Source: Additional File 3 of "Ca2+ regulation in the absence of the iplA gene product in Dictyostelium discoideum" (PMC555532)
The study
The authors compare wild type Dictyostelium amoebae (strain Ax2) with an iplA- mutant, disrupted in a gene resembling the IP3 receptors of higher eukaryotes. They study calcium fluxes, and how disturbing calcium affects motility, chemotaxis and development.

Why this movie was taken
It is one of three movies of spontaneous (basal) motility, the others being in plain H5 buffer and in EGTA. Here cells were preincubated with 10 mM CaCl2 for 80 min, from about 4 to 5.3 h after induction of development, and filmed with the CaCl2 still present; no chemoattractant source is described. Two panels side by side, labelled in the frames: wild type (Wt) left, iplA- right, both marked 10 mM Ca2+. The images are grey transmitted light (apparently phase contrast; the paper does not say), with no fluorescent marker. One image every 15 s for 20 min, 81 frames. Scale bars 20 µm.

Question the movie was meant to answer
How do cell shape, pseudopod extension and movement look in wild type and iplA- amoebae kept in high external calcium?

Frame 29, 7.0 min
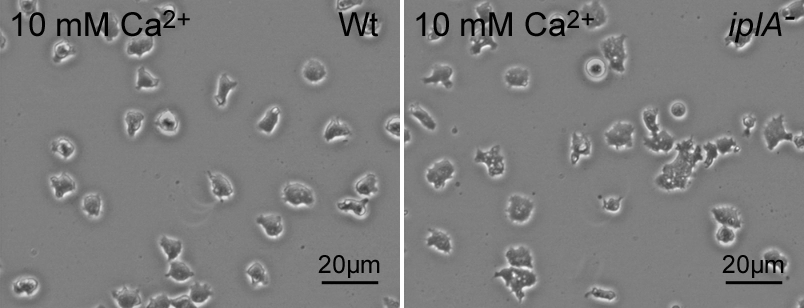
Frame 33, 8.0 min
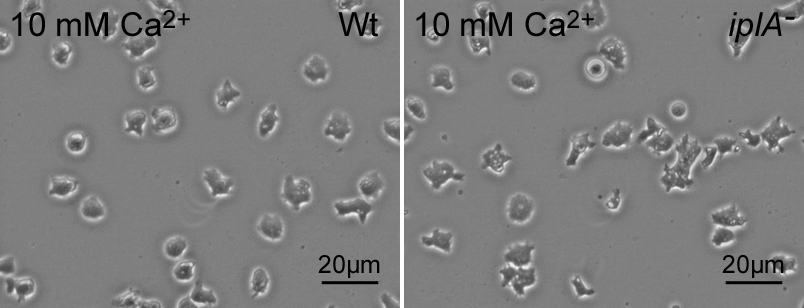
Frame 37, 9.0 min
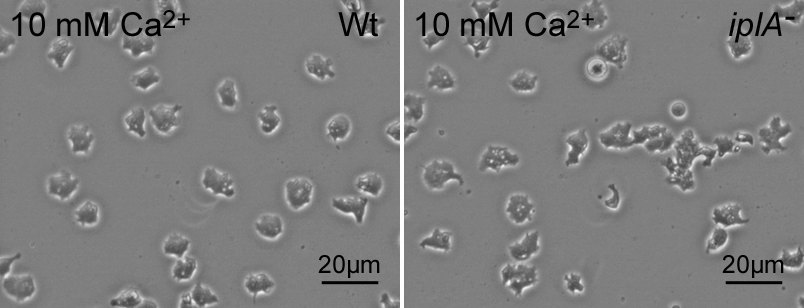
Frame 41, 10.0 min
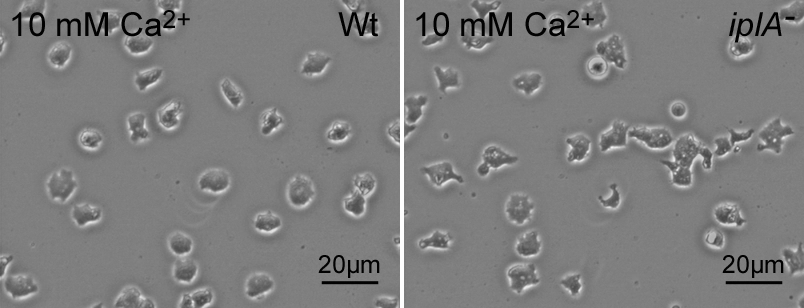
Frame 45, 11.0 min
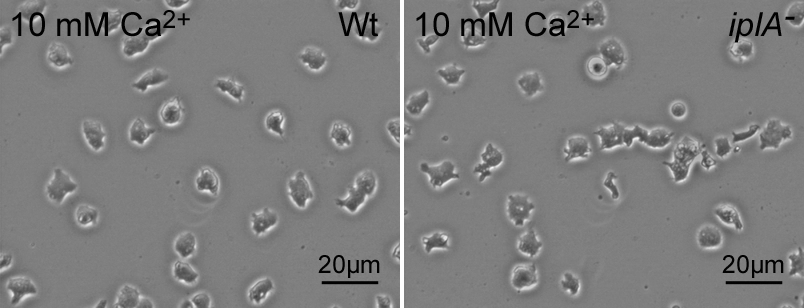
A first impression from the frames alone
Wild-type cells flatten together twice, about 10 min apart, with no matching phase in iplA-. Frames and notes: between 6.8 and 9.0 min, 19 of 20 followed wild-type cells lost bright rim and 17 enlarged their footprint, while dust stayed sharp. Bright rims fell again at about 18-19.5 min. Rounding between the two was staggered, and no comparable shared change was noted in iplA-. Established: starving Dictyostelium relays cAMP, and iplA nulls lack the Ca2+ response to it. Inference: cells without an applied attractant may share a slow signal that sets adhesion or cortical tension. A roughly 10 min interval is longer than the 6-7 min relay cited, so high Ca2+ might slow the cycle, or the two events may be unrelated. One field per strain cannot establish a strain difference.

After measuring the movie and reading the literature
Starving amoebae flatten together, as already known
In high calcium, all 16 normal amoebae that could be followed in one field flattened together within about two minutes, and 10 of 12 lost bright rim again about 10.5 minutes later; this looks like a known collective rhythm of starving amoebae, and its absence from the mutant is not established.

What cannot be tested comes first: the movie has no cAMP or calcium reporter, no contact imaging and one field per strain, so neither the signal nor a strain effect can be settled. What can be tested is whether wild-type amoebae flatten together twice.

The first time, they do. Between frames 24-28 and 34-38 the bright phase halo fell in 16 of 16 tracked cells, to a median of 0.63, a shared drop never matched in 1000 time-shuffled sets. Steepest falls lay between 6.5 and 8.25 min. Outer footprint grew in 10 of 10 isolated cells, about 13%, though a second area measure was weaker (10 of 16, p=0.051). Close-ups show thick cells becoming spread, spiky and granular, and 12 of 16 slowed. Focus was the main worry, since speck contrast and halo are negatively correlated (-0.67). Blurring real frames lowers both together, whereas in the event halo went down and specks slightly up; drift and background show no jump, and halos recovered without the specks changing back.

The second time is only partly shown. Halo fell in 10 of 12 cells (p=0.005-0.018), but footprint grew in 1 of 5, timing was loose (SD 1.22 min) and cells did not slow. One interval of about 10.5 min is not a period, and the two events may be unrelated.

The strain claim fails as a general statement. In this movie iplA- cells show only a weak shared fall (14 of 17, p=0.057), shallower than wild type in 99.6% of cell resamples. In plain buffer, however, 11 of 12 iplA- cells lose halo together (-0.32, p=0.027), against -0.20 in wild type. The source paper also shows that iplA- cells loaded with 20 mM calcium regain a cAMP-evoked calcium rise (Figure 12).

The source paper says that calcium-treated cells behave like controls; Figure 4 gives stills and Figure 5 capillary tracks, and the passages read mention no synchrony. The behaviour is already described elsewhere: starving amoebae synchronously move closer to the substrate, losing bright-field contrast, every 6-12 min, starting at 10-12 (PMC3547869), and optical waves reflect shape change in step with cAMP (PMC4938087). The interval here lies inside that range, so slowing by calcium is not needed.

A cAMP-paced collective contact change is the best inference (about 70%); a common outside disturbance remains possible (about 15%), as no front or shared direction was found. What is left as new is one unreported example of a known behaviour, not a mutant phenotype.

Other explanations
1) Focus shift, about 4%. For: speck contrast rose 6-7% at the first event and is negatively correlated with mean halo over the clip (-0.67; -0.33 after detrending; -0.50 and -0.49 in iplA-). Against: slow drift across the median template also changes this contrast, halo recovered while it stayed near 1.0, blur moves both the same way whereas the event moved them apart, and footprints grew. Blur is only a proxy for optical defocus toward the substrate. 2) A common outside disturbance (temperature, medium, light, vibration), about 15%. For: one sharp event with no front, and a looser second one. Against: no jump in position or background; a chemical or thermal change cannot be tested. A wave at usual speeds would cross this 140 um field in under a minute (established knowledge), so the missing front does not separate the two. 3) Chance overlap of independent cycles: 0/1000 shuffles for event 1; p=0.005-0.018 for event 2 in windows chosen after viewing, so about 5% for event 1 plus unrelated event 2 being the whole story is too low to exclude two unrelated events. 4) iplA-dependent phase, about 6%: for, 99.6% of cell resamples in Ca2+ and 97.7% in EGTA favour a deeper wild-type drop; against, buffer shows the reverse (only 11.8% favour wild type), and iplA- in buffer is not clearly shallower than wild type in Ca2+ (72%). Large clustered iplA- cells track badly.

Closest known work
Nearest: PMC3547869 (opened). Starving Dictyostelium periodically and synchronously reduce cell-substrate distance; close contact goes with loss of bright-field contrast; period 6-12 min, 10-12 min at first, later 6-7; QCM example 9 min. Same: starving cells, collective loss of contrast, about 10 min. Differs: higher density (3,750-8,000 cells/mm2), many cycles, contact measured directly, no 10 mM Ca2+ and no iplA mutant in the passages read; shape changes there are subtle, and area correlates poorly with impedance. PMC4938087 (opened): cAMP waves every 5-10 min, optical density reflecting shape change in step; strong adhesion alters the relay. PMC9300675 and PMC13696953 (openings only): synchronous Ca2+ oscillation in early development; cAMP-evoked Ca2+ rises. Left as new: only one unreported example at low density in 10 mM Ca2+.

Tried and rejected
Global dark-area threshold: erratic. Flood-fill segmentation: leaked in rounded cells. Polar contour fit: outlines displaced onto the bright lower halo, discarded although it agreed (a check gave no output). Halo-ridge peak height: changes of only 2% although 15/16 fell. Spatial front and common direction: none found. Speed dip at the second event: none. Wild-type versus iplA- comparison: significant in Ca2+ by cell resampling, reversed in buffer.

